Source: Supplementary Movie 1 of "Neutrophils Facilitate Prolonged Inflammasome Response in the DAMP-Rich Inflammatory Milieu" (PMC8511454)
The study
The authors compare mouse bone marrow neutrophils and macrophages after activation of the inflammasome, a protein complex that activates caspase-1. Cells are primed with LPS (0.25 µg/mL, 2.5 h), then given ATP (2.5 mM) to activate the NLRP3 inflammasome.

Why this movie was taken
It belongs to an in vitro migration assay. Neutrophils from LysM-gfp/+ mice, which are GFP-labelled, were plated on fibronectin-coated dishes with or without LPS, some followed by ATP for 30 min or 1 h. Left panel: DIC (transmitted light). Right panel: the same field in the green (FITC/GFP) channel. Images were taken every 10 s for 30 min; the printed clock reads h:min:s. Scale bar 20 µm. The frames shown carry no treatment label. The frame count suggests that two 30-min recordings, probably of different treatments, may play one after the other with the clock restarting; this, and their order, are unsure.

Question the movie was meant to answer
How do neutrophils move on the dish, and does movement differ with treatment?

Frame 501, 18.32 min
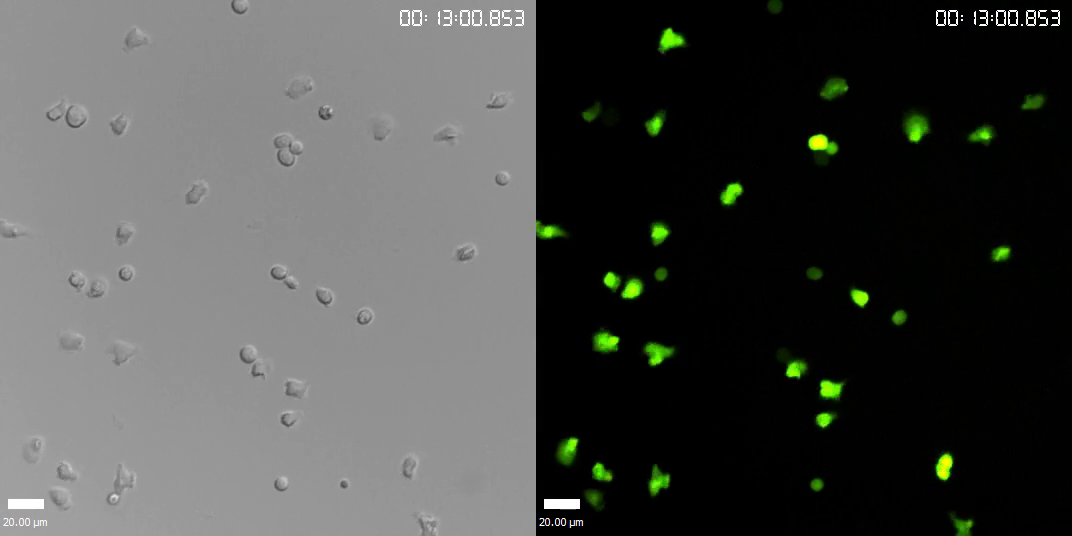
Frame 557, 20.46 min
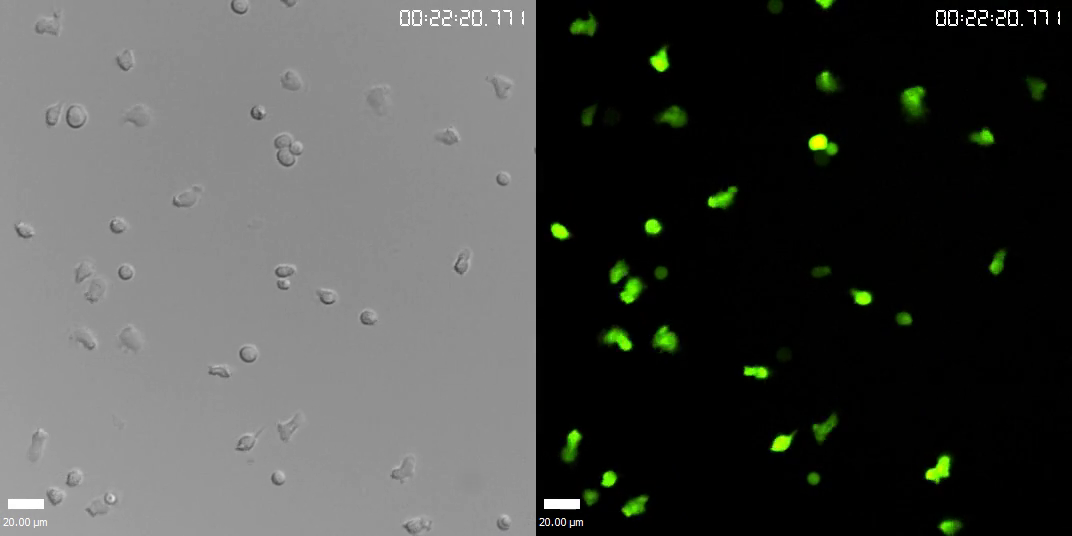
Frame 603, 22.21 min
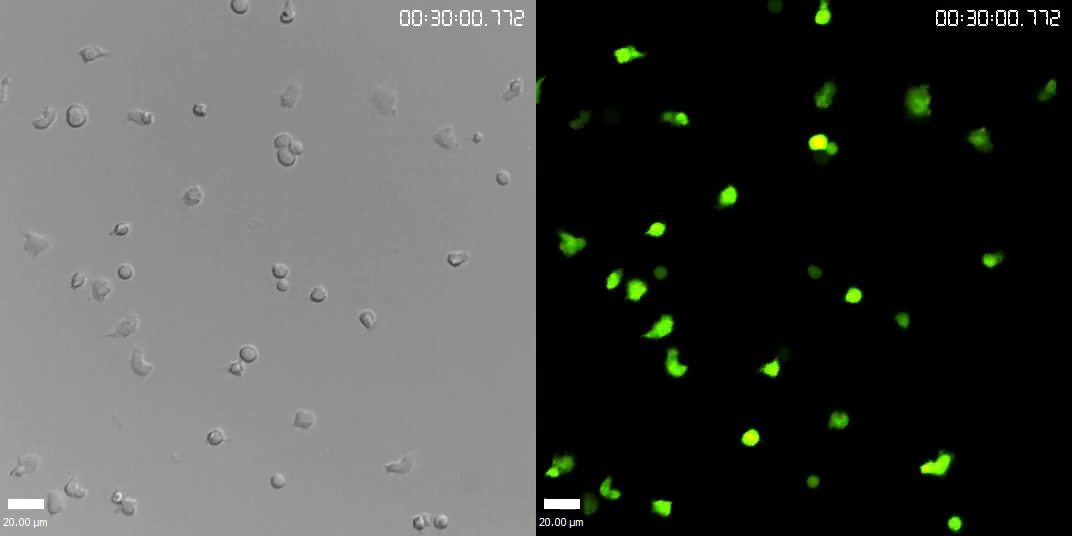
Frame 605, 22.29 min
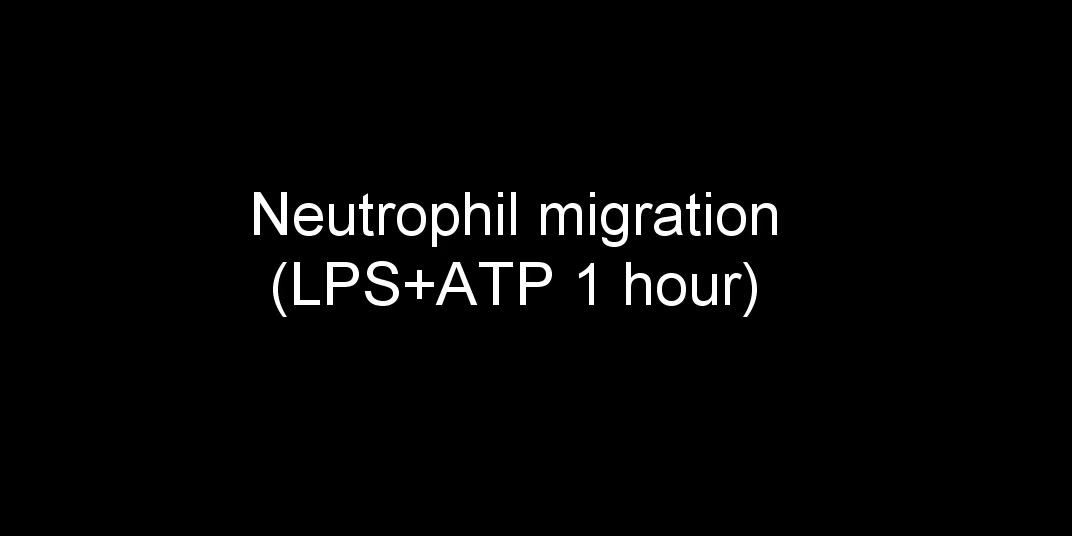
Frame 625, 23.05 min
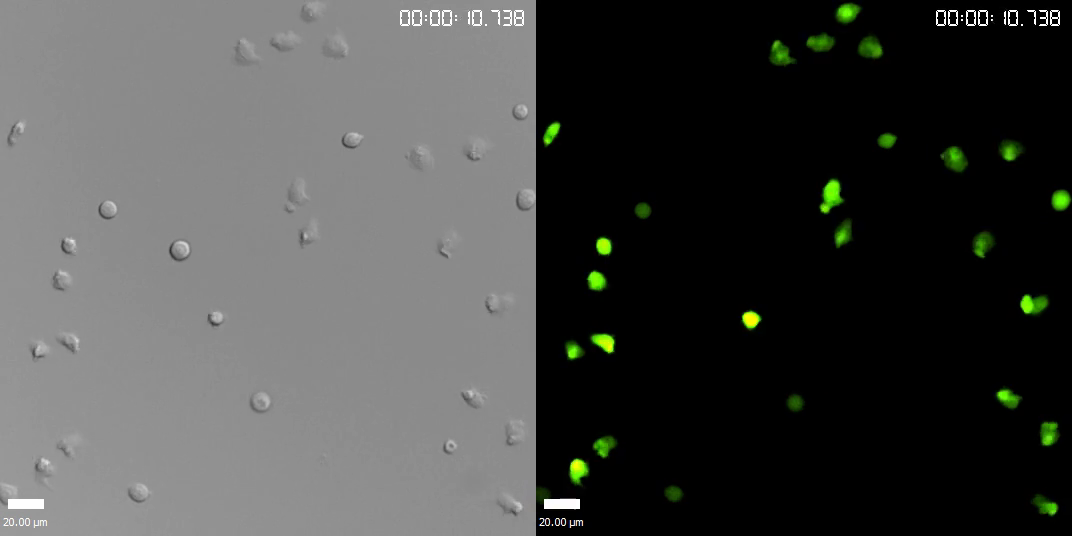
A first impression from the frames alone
A crawling neutrophil touches a stationary multi-lobed neighbour, which then polarises and moves away from the contact. Seen: at 26:00 a neutrophil with a trailing tail meets a multi-pronged, stationary neutrophil. By about 29:40 the neighbour has one bright body pointing away, a dim extension facing the contact side, and has moved aside. Other sustained moves also begin beside a touching neighbour: an LPS cell near 12.14 min, an ATP cell at 18.74-20.46 min, and a cell leaving its cluster in the 1 h recording. Inference: contact may supply the symmetry-breaking cue that isolated, shape-cycling cells lack, like contact inhibition of locomotion. Mechanical pushing or chance are alternatives.

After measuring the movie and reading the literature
Touched neutrophil moves off, but also did before
A white blood cell touched by a crawling neighbour does reshape and move away, but it had made an equally long run minutes earlier with nothing beside it, and in this file touching was followed by long runs no more often (4 of 28) than merely passing close by (10 of 69).

What cannot be settled comes first: nothing here isolates cause, and only 9 pairs of tracked cells touch, so a small effect of contact on neutrophil running cannot be excluded. What can be tested speaks against the proposed reading.

Neutrophils primed with LPS, with or without ATP, cycle through shapes on fibronectin with occasional runs. The first reader picked out a tailed crawler reaching a multi-pronged neighbour, which then elongates and leaves, and proposed that contact broke its symmetry.

The encounter is real. The masks come within 0.5 um at frame 577, DIC shows the touching shapes, and the neighbour has moved 14.3 um by frame 601, body in front and tail behind. Drift is about 2 px.

Its history undoes the reading. At frames 471-495, with the nearest GFP cell 17.7 um away and no cell beside it in DIC, it had run 14.4 um, almost straight toward the crawler. It was elongated in 51% of frames before contact and 62% after, and already polarised just before the touch. Its exit ended about 70 degrees off the contact axis, while the crawler kept its tail and advanced 12.4 um. This looks like sidestepping (inference).

Across the three treated clips, 2 of 51 sustained runs began within two minutes of a contact, against 2.6 when contacts are shifted in time; with neighbours within 3 um, 13 of 51 against 10.4. Long moves followed 4 of 28 touches and 10 of 69 near misses. Away-bias was no stronger after touch (cosine 0.24 vs 0.32; 68% in both) and displacement no larger (4.8 vs 5.5 um).

Against my reading: compared with random times, displacement after touch was larger (4.96 vs 4.02 um, p=0.021) and biased away (p=0.008, or 0.14 at a looser gap). Separation after closest approach explains the direction (inference); the displacement excess disappears without two pairs. One of these, 23/24, has a crawler already running before contact, although its neighbour did speed up. Near misses favour cells already moving, and per-pair intervals are wide, about 3 um either way.

The paper tracks spots and reports longer, less straight, more random tracks; I found no contact analysis. Isolated neutrophils polarising and migrating randomly is established (PMC10293741). Fly hemocytes show synchronised stages and directed departure (PMC4398973); the focal pair shows neither.

Verdict: event partly as described; contact-cue reading not supported. Spontaneous motility with steric avoidance is the best account (about 75%).

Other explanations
1. Contact-triggered repolarisation / contact inhibition of locomotion, about 12%. For: timing at 577-601; cell 24 moved more after touch; excess over random times. Against: equal isolated run beforehand; exit about 70 degrees off the away axis; crawler neither reverses nor loses its tail; 2 of 51 runs follow contact, as expected by shift. The intervals do not exclude an effect of up to about 3 um.
2. Mechanical pushing, about 9%. For: a crawler protrusion touches at 577-581. Against: the neighbour keeps moving at 583-601 with a gap of 4.2-7.6 um, so sustained travel is not pushing; an initial nudge is possible.
3. Short-range secreted cue, about 4%. It could make touches and near misses alike, but so does geometry; untested.
4. Artefact: not for the focal pair (drift about 2 px, no repeated frames in recordings). The first tracker did corrupt pair 23/24 and was replaced.

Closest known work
Nearest opened: PMC10293741 (passages). Isolated mouse neutrophils on glass polarise and migrate randomly unstimulated, depending on Dock2/Rac, with stalling phases in chemokinesis. Same: intermittent polarisation without a neighbour. Different: glass, Rac-FRET, no LPS/ATP. What is left as new: nothing established.
PMC4398973 (opened, passages): Drosophila hemocyte contact inhibition, with synchronised kinematic stages and directed departure. Same: moving blood cells touch and separate. Different: in the focal pair no reversal, and across 28 touches direction does not differ from near misses.
PMC5161303 (not opened; abstract): collision outcomes on micropatterns include reversing, sticking and walking past; the focal event most resembles walking past.
PMC10553818 (not opened; abstract): HL-60 polarity and reorientation.
Searches surfaced no neutrophil contact-inhibition paper, but cover only open titles/abstracts.

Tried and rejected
The first tracking run gave no output and was rerun. That tracker let one touching cell absorb the other in pair 23/24, so its event statistics were discarded and redone. The focal gap series in a check comes from the first tracker; the corrected one agrees on the minimum at 577. The nominal contact effect against random times was not accepted: random times do not control for closeness, partners are counted twice, and it vanishes without two pairs. Dim cells were included as possible triggers in the episode count; fully GFP-negative cells were checked in DIC only for the focal cell. Untreated clip excluded for its coherent drift.

